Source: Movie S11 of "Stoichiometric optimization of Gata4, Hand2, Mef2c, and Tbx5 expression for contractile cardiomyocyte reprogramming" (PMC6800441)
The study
The authors transduce mouse embryonic fibroblasts with retroviruses carrying heart transcription factors (Gata4, Mef2c, Tbx5, with or without Hand2), aiming to convert them to cardiomyocyte-like cells. They compare constructs that link the genes in different orders with 2A peptides, giving different relative protein levels.

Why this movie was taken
It is one of two movies (S11 and S12) of the three-factor construct M-G-T (Mef2c-Gata4-Tbx5, no Hand2), in a set comparing constructs. The cells are wild-type mouse embryonic fibroblasts cultured in cardiac induction medium containing TGF-β inhibitors, filmed live at day 18 after transduction through a 20X objective. It is a single grey transmitted-light view; no fluorescent marker is described. The frame interval, duration and scale bar are not given. The file has 354 frames, of which only about 73 are distinct, so many are repeats. The last frame is darker overall than the first; the paper does not explain this.

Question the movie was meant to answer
Do any cells in the field move spontaneously at this stage, and if so, where, how, and with what rhythm?

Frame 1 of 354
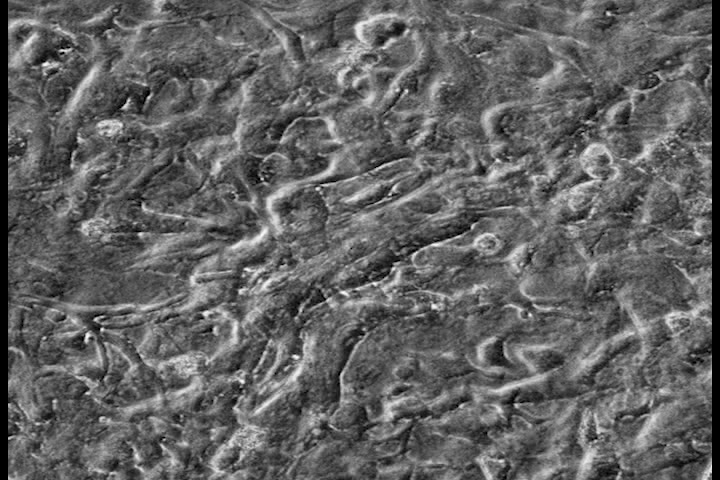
Eighteen days after transduction, these mouse embryonic fibroblasts have grown into a crowded, overlapping culture. Broad, flat cells lie among long spindle-shaped ones, and a bundle of elongated cells runs obliquely through the middle of the field. A few rounded or granular bodies sit among them, probably dying, detaching or vacuolated cells. Contrast comes from cell thickness and edges, so neither the transgenes nor sarcomeres can be read here, and shape alone cannot separate reprogrammed cells from fibroblasts.

The M-G-T construct makes Mef2c, Gata4 and Tbx5 from one transcript, with 2A peptides separating the proteins. In other work, high Mef2c relative to Gata4 and Tbx5 favours cardiac gene activation, while TGF-β inhibition restrains the competing fibrotic, myofibroblast programme. Only a minority of cells usually acquire working sarcomeres and calcium handling. In those that do, spontaneous depolarisation releases calcium from the sarcoplasmic reticulum, myosin pulls on actin, and calcium reuptake lets the cell relax.

The movie tests whether any cell completes that cycle unprompted. A beating cell should shorten and recoil repeatedly, tugging attached neighbours, whereas fibroblast crawling would be slow and would not reverse rhythmically. This single frame gives the resting layout only; contraction cannot yet be judged.

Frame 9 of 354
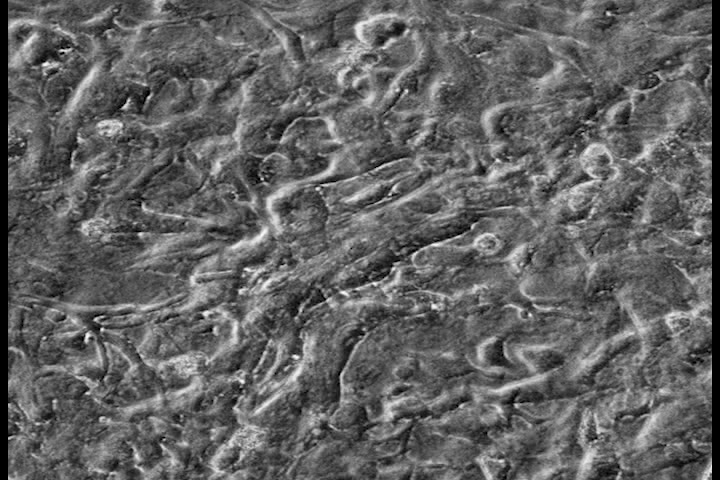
The cells cannot be judged at rest here, because both frames are copies of one view of the culture. Every outline and contact is unchanged: the oblique bundle of elongated cells, the broad cells beside it and the rounded bodies among them. That sameness says nothing about whether a cell is contracting, relaxing or quiet.

So this does not count against reprogramming, nor is it evidence of a diastolic pause. In other work, fibroblasts reprogrammed with Hand2 as a fourth factor, and with TGF-β signalling blocked, fire spontaneous action potentials whose rate and shape differ from cell to cell (PMC4579788). When cells carry only Gata4, Mef2c and Tbx5, many make sarcomere proteins but far fewer contract (PMC6482135). A beat here should therefore be expected in a few cells, each on its own schedule. It would show at the next new view as a local pull in which opposite borders of one cell approach each other, whereas drift of the culture would move all cells together.

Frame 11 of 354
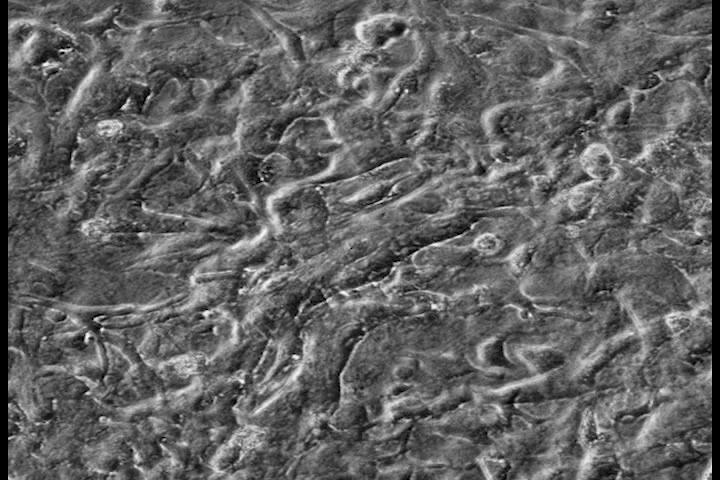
One cell has now shortened. It is the broad, flat cell, with a visible nucleus, that lies between the lobed rounded cell and the oblique bundle. Its far corner, toward the lobed cell, moves inward while its border facing the bundle moves the opposite way, so the two sides approach each other across the nucleus. The shift is a small fraction of the cell's width, far too slight to see as a change of outline, but opposed movement within one cell is what a contraction should do and what drift or a general focus change would not.

The arched edge between this cell and the bundle is nudged too, which suggests that the pull loads its neighbour. The bundle's own slender cells, the rounded bodies and the broad cells farther away hold their places. Working myofibrils switched on by calcium would explain so local and quick a pull, though neither sarcomeres nor calcium are seen here. A single pull gives no rhythm; the test is whether the borders recoil and do it again.

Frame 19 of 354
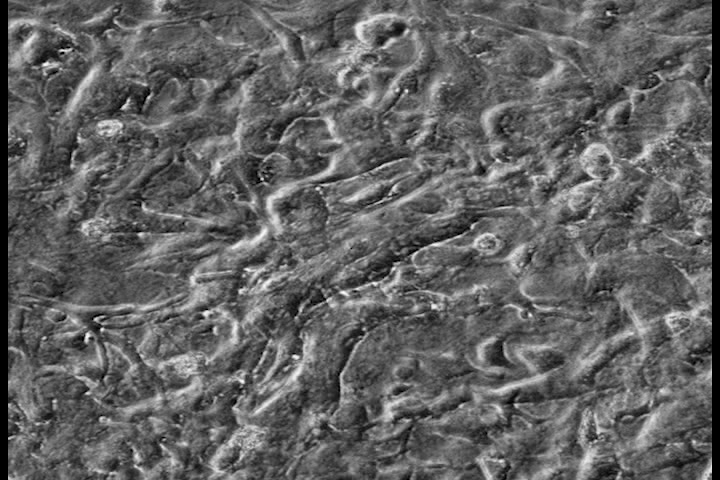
No cell adds a movement here, because the culture is still shown in the single view that began with the pull in the last note. The broad cell between the lobed rounded cell and the bundle appears shortened throughout for that reason alone; it is not evidence that the cell holds its contraction. The same caution covers the rounded cell with its lobe: an unchanged lobe in a repeated view cannot rule out blebbing.

What this does set is the limit of the evidence. Each view lasts several frames of the file, so a pull and its release can be told apart only from one view to the next, and a beat shorter than that spacing could be caught halfway or missed. Sustained shortening, as in a slow fibroblast contraction, and a brief twitch driven by calcium release would look alike until the next view. No relaxation has been seen yet, so the cycle remains half shown and no rhythm can be claimed.

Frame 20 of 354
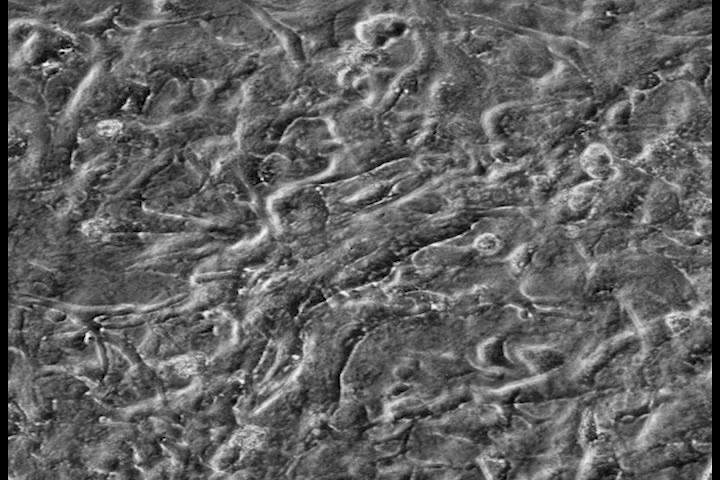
The broad cell between the lobed rounded cell and the bundle is letting go. Its far corner moves back outward and its border facing the bundle returns most of the way, so the earlier shortening is largely undone by the next distinct view. Fast reversal in place fits myosin being switched off as calcium is taken back up; a crawling fibroblast would not reset its shape like this.

A second place now moves. Beyond the splayed near end of the bundle, the steep part of the neighbouring broad cell's curved edge is drawn toward that cell's own body, and small cells lower down beside the strands shift as well. The first cell relaxes as these are displaced, so one shared contraction is unlikely to explain both; there may be separate beating cells.

The rounded, granular-looking cell at the bundle's near end keeps its thick border and shows no pull above the noise. One pull and release now make a complete cycle in one cell, but a rhythm needs it to recur.

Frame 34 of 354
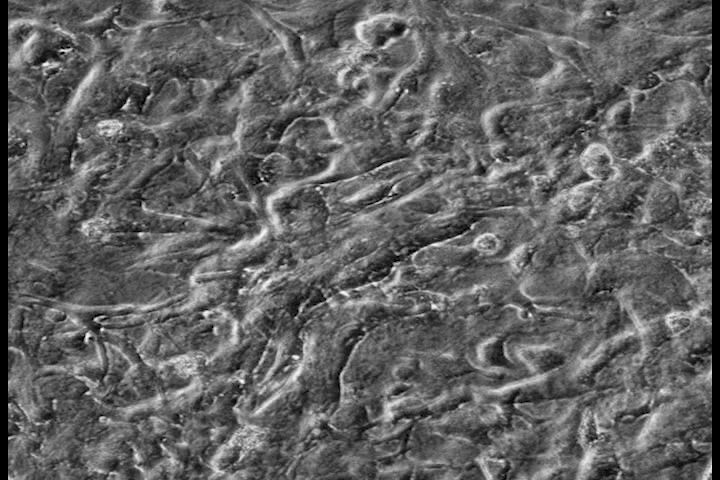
The broad cell between the lobed rounded cell and the bundle finishes relaxing. Its opposite borders stand farther apart than in the last note, close to where they were before its pull, so this cell has gone through a full contraction and recoil.

Beyond the bundle's splayed near end, the broad cell's curved edge also springs back to its usual place, while the slender strands beside it and the small cells below shift slightly the other way. Those lower cells are therefore being moved back and forth and are not simply holding steady tension. Cells far from these places, including the small round cell across the gap and the granular bodies, stay put, which argues against stage drift.

Contractile cells in a crowded sheet would tug whatever they adhere to, so some of the strand movement may be passive. The bundle's parallel alignment still says little, since crowded fibroblasts align in the same way. One complete cycle has been seen in one cell; it must recur before there is a rhythm.

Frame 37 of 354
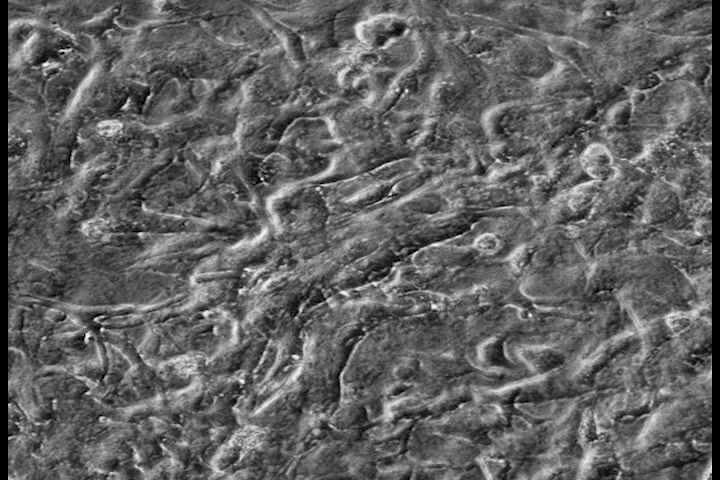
A second contractile site starts up well away from the bundle. The spindle cell that ends beside a small, bright granular body begins to shorten: its upper part and the striped cell body below it move toward each other. Nearby flat cells move much less, so this is a local pull and not a shift of the whole culture.

The broad cell between the lobed rounded cell and the bundle is meanwhile no longer fully relaxed. Its far corner has started inward again while its other border has barely moved, which could be the early part of another pull.

In the bundle, the oval body, probably a nucleus, shifts slightly along the bundle's length, while the cells' ends stay in place. It may be carried by weak tension inside that cell or by a pull from a neighbour. This movement is smaller than that at the spindle cell, so the bundle is not the main active site. Two separated places moving out of step suggest independent pacemaking, but calcium is not seen.

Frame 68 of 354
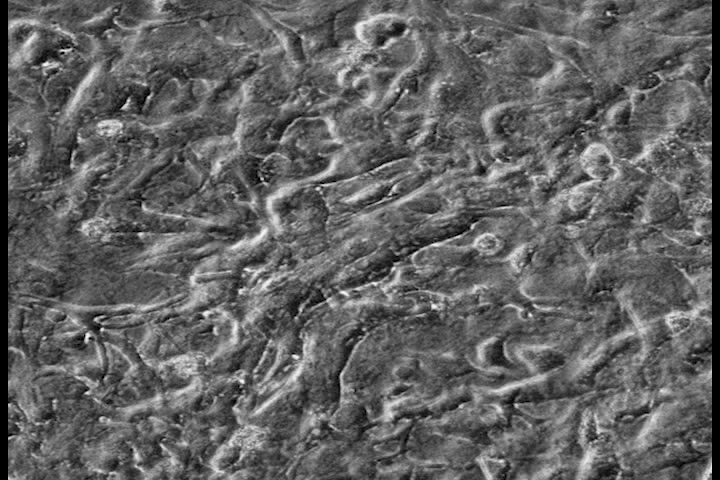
The broad cell between the lobed rounded cell and the bundle contracts a second time. Around frame 46 its opposite borders converge by roughly 2 to 3 per cent of the distance between them, and by frame 56 they have sprung back. The slender cell along the bundle's near flank is tugged slightly toward it, as a mechanically attached neighbour should be. The repeat in the same place and direction makes a beating cell the best explanation; noise or focus would not choose the same borders.

The distant spindle cell reaches its greatest shortening at about the same time but lets go more slowly, over the next two distinct views. Its longer relaxation suggests slower calcium reuptake or a stiffer load, though neither is measured.

The oval body in the bundle slides back and forth along the bundle over these views without the cell's ends moving. At the edge of the field a small cell twitches with the second pull, and cells below the bundle's splayed end shift later. Several sites are therefore active.

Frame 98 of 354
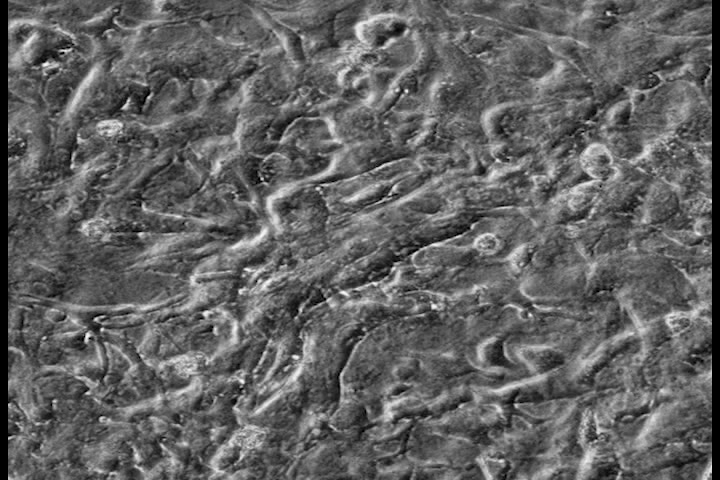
The broad cell between the lobed rounded cell and the bundle contracts a third time. Relaxed at first, its borders converge again around frame 82 by about as much as before, and most of that is undone by frame 91. The slender cell on the bundle's flank is drawn toward it once more. The three pulls, at frames 11, 46 and 82, are almost evenly spaced, about four distinct views apart, which fits a cell with its own pacemaking. With so few views per cycle, faster beats could hide between them.

At the distant spindle cell, the parts now move the other way: the striped cell body is dragged toward its lower neighbour and stays there for two views. Either the adjoining cell is contracting or the pull within this pair has changed direction. This runs out of step with the spindle cell's own earlier shortening.

Near frame 74 the strands at the bundle's splayed end and the curved edge beside them shift slightly. The bundle moves less than these sites and is partly being pulled by its neighbour.

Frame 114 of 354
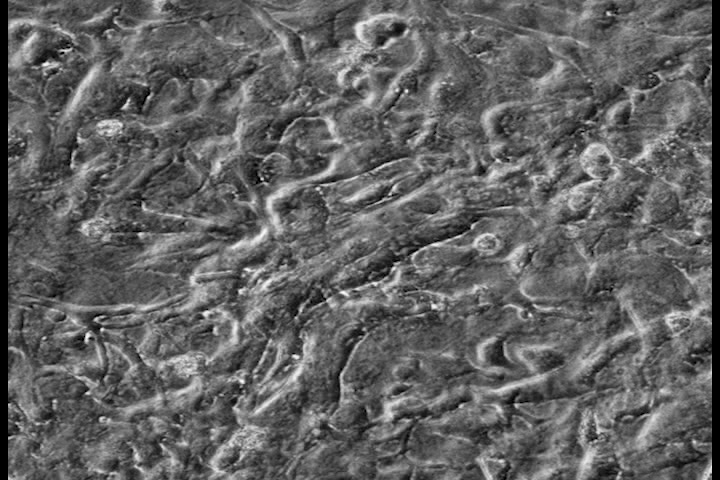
The contracted cells are relaxing, and the movement shifts to other places. At the distant spindle cell, the striped body that had been dragged toward its lower neighbour returns most of the way over two views, a gradual release. The broad cell between the lobed rounded cell and the bundle makes no new full pull; its border facing the bundle tightens slightly at frame 101 and eases again, so it is not completely slack.

At the same view the curved edge beside the bundle's splayed near end is drawn in, as it was at frames 20 and, more weakly, 74, and by frame 110 it has recoiled. The bundle's arched tip is nudged at this time too. These returns fit brief contractions in a neighbouring cell better than lasting remodelling of adhesions.

The unequal spacing of the curved edge's movements contrasts with the more even pulls of the broad cell. The cells are therefore probably not beating as one coupled sheet, but with views this sparse a missed beat would also make spacing uneven.

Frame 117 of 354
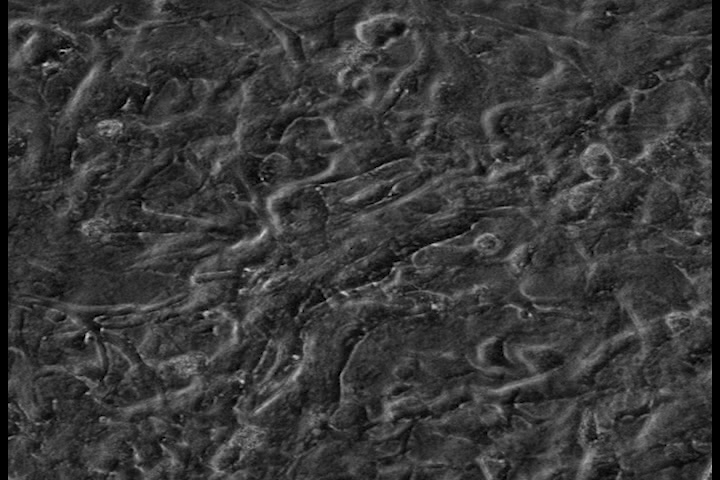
No new cell behaviour is recorded at this step: the recording has gone back to its opening view, now displayed more darkly. The cells' positions, and even the fine grain over them, match frame 1 and not the view just before, so the dimming belongs to how the clip was assembled and not to the lamp, the cells or cell death.

The apparent changes across the step are therefore a jump backward in time. The broad cell between the lobed rounded cell and the bundle looks fully relaxed, its state before the first pull, and the striped body at the distant spindle cell is back where it began. Neither is a release that happened here.

This matters for rhythm. The cycle after frame 110 is not seen, and intervals cannot be counted across the jump. The evidence so far remains three pulls of the broad cell, slower movements at the spindle cell, and smaller tugs around the bundle's splayed end.

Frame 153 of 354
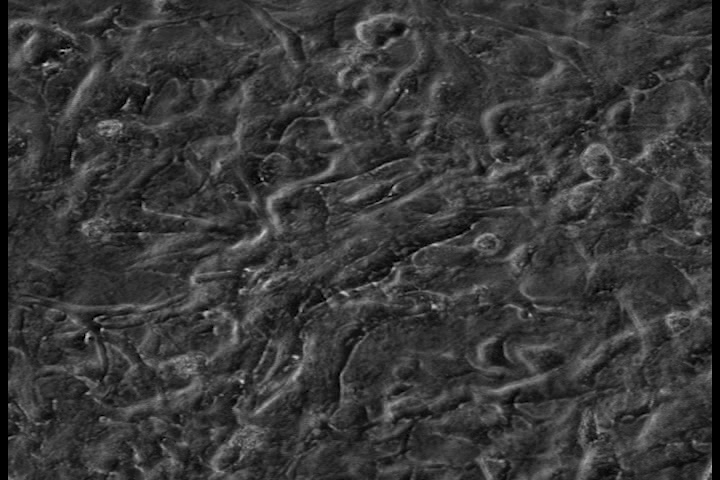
The broad cell between the lobed rounded cell and the bundle is shown going through its first contraction again, because this stretch repeats the opening views in darker form. It is relaxed at the start, its opposite borders draw together from about frame 127, most of the pull is released by 136, and the cell is open again by 145. Since it is the same event, it adds no beat to the count; it shows only that the movement is still traceable in the dimmer picture.

The curved edge beside the bundle's splayed end is drawn in as that cell lets go and recoils in the following view, the same order as before. At the very end the spindle cell beside the granular body begins to shorten.

The bundle's interior does not change to a lasting new state. Its texture stays equally similar from view to view, and only the oval body shifts slightly. There is thus no sign here of a sustained contraction in the bundle, and its small movements may be partly passive.

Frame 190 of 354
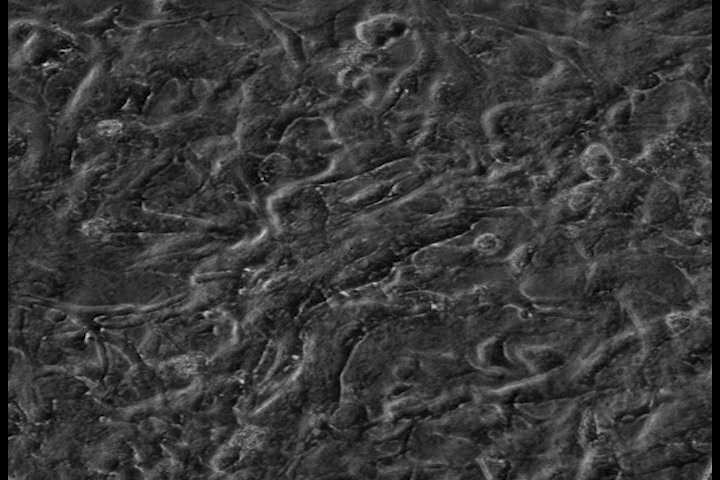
Two separated cells contract in the views repeated here, but these are the same contractions already seen between frames 37 and 74. The spindle cell beside the granular body shortens from frame 154, is shortest near 162 and lets go gradually until about 181. The broad cell between the lobed rounded cell and the bundle pulls only around frame 162 and has recoiled by 172. The broad cell's quicker release compared with the spindle cell is therefore a feature of one pair of events and not of repeated trials.

The difference in recovery could come from calcium handling, from the amount of contractile material or from stiffer surroundings; the view cannot choose between them.

The bundle does not switch between two internal states. The oval body moves to and fro along its length over several views, but the cytoplasm around it shows no lasting mottled or streaked phase. Its cells are best described as slightly displaced, with weak contraction of their own possible but unproven.

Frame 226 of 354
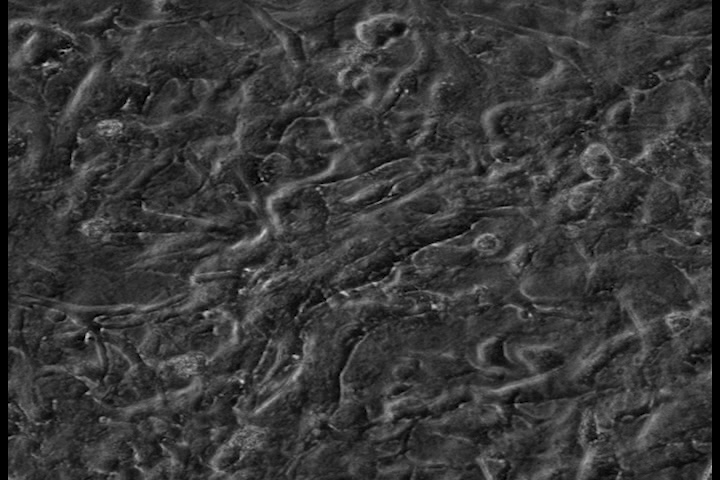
The culture is not quiet in this stretch, which repeats the views last seen between frames 74 and 110. The broad cell between the lobed rounded cell and the bundle makes its third pull around frame 199, tugging the slender cell on the bundle's flank, and is mostly relaxed by 207. At the distant spindle cell the striped body is dragged toward its lower neighbour through 199 and 207, and then returns.

Near frame 217 the curved edge beside the bundle's splayed end is drawn in and then recoils by 226. A pull does therefore reach these contacts, although it is not clear whether it comes from the strands or from the broad cell that owns the edge.

Because these are replayed events, they cannot lengthen the record or confirm a period. Seen again, they support beating by more than one cell, out of step and with different recovery times. The oval body in the bundle also shifts a little, but no evidence picks out a resting state and an excursion there.

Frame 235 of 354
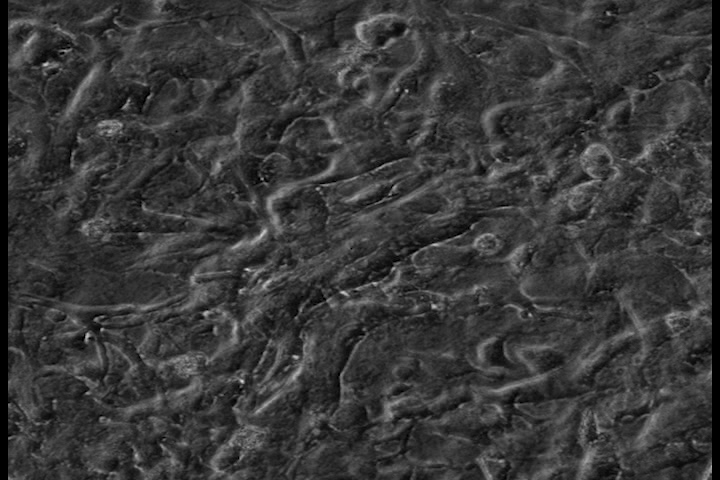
The spindle cell beside the granular body contracts again in the last view, which is new and not a repeat. Its upper part and the striped body below it move toward each other, in the same direction and by nearly as much as in its first shortening. That makes the movement recurrent there, with the opposite drag of the striped body falling between the two.

The broad cell between the lobed rounded cell and the bundle does not pull; its borders stand farther apart than in the view before, so it is now relaxed. If its three earlier pulls marked a strictly even beat, a fourth was due at about this view. Either the interval varies or the contraction fell between views.

The broad, thin cell beside the bundle and its slender process hold still, which makes drift unlikely. The two active cells are thus in opposite states, one shortened and one open. That argues against a single pacemaker driving them together, though coupling with a delay is not excluded.

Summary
By day 18, the mouse fibroblasts carrying Mef2c, Gata4 and Tbx5 form a crowded, overlapping sheet in which most cells hold their outlines and contacts. A few move locally and reversibly. The clearest is the broad, flat cell with a visible nucleus between the lobed rounded cell and the oblique bundle. Its opposite borders converge at frames 11, 46 and 82 and recoil each time within one or two views, tugging the slender cell on the bundle's flank. A spindle cell beside a granular body, far from the bundle, shortens at frames 37–46 and relaxes slowly; the striped body below it is dragged the other way at 82–91; the spindle cell shortens again at 235. Smaller tugs occur around the bundle's splayed end and at the field's margin. The bundle's interior only shifts slightly and does not switch states. The record is short: about 14 distinct views. The darker stretch from frame 117 replays the same events, adding one new view at 235, and from 236 it replays again, so the final third adds nothing.

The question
Yes, some cells very probably move spontaneously, which agrees with the movie's legend calling them beating. The movement is a small local shortening and recoil, about 2 to 3 per cent of the distance across the broad cell, too slight to see as a change of outline. In that cell the pulls are about 35 frames, or four views, apart. This is nearly even, but a fourth pull due at the last view is absent. Three pulls do not establish a regular rhythm, and sparse views could hide faster beats or alias them. No rate in seconds can be given, because the frame interval is unknown. The spindle cell's movements are slower and out of step. Calcium and sarcomeres are not shown, so motion alone does not prove cardiac identity.

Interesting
First, separated cells moved out of step. Each may have its own pacemaker, with poor electrical coupling. Confidence is moderate that they are independent and low about the cause. Fast voltage or calcium mapping across the field, with connexin-43 staining, would test this.

Second, the broad cell recoiled by the next view or two, whereas the spindle pair took two or three views to relax. Slower calcium reuptake, fewer myofibrils or a stiffer load could explain it. Confidence is low, from so few events. Timed calcium imaging with traction-force microscopy, then α-actinin staining of the same cells, would separate these; SERCA block should slow relaxation if reuptake sets it.

Third, beating was faint and confined to a few cells, and the conspicuous aligned bundle was mostly passive. In other work, most fibroblasts expressing all three factors make sarcomere proteins, but about eight-fold more cells contract when Hand2 is added (PMC6482135). Poor sarcomere organisation may therefore limit force here. Confidence is moderate as a general idea and low for these cells. Live titin-reporter imaging of M-G-T cells alongside movement tracking would show whether still cells lack ordered sarcomeres.

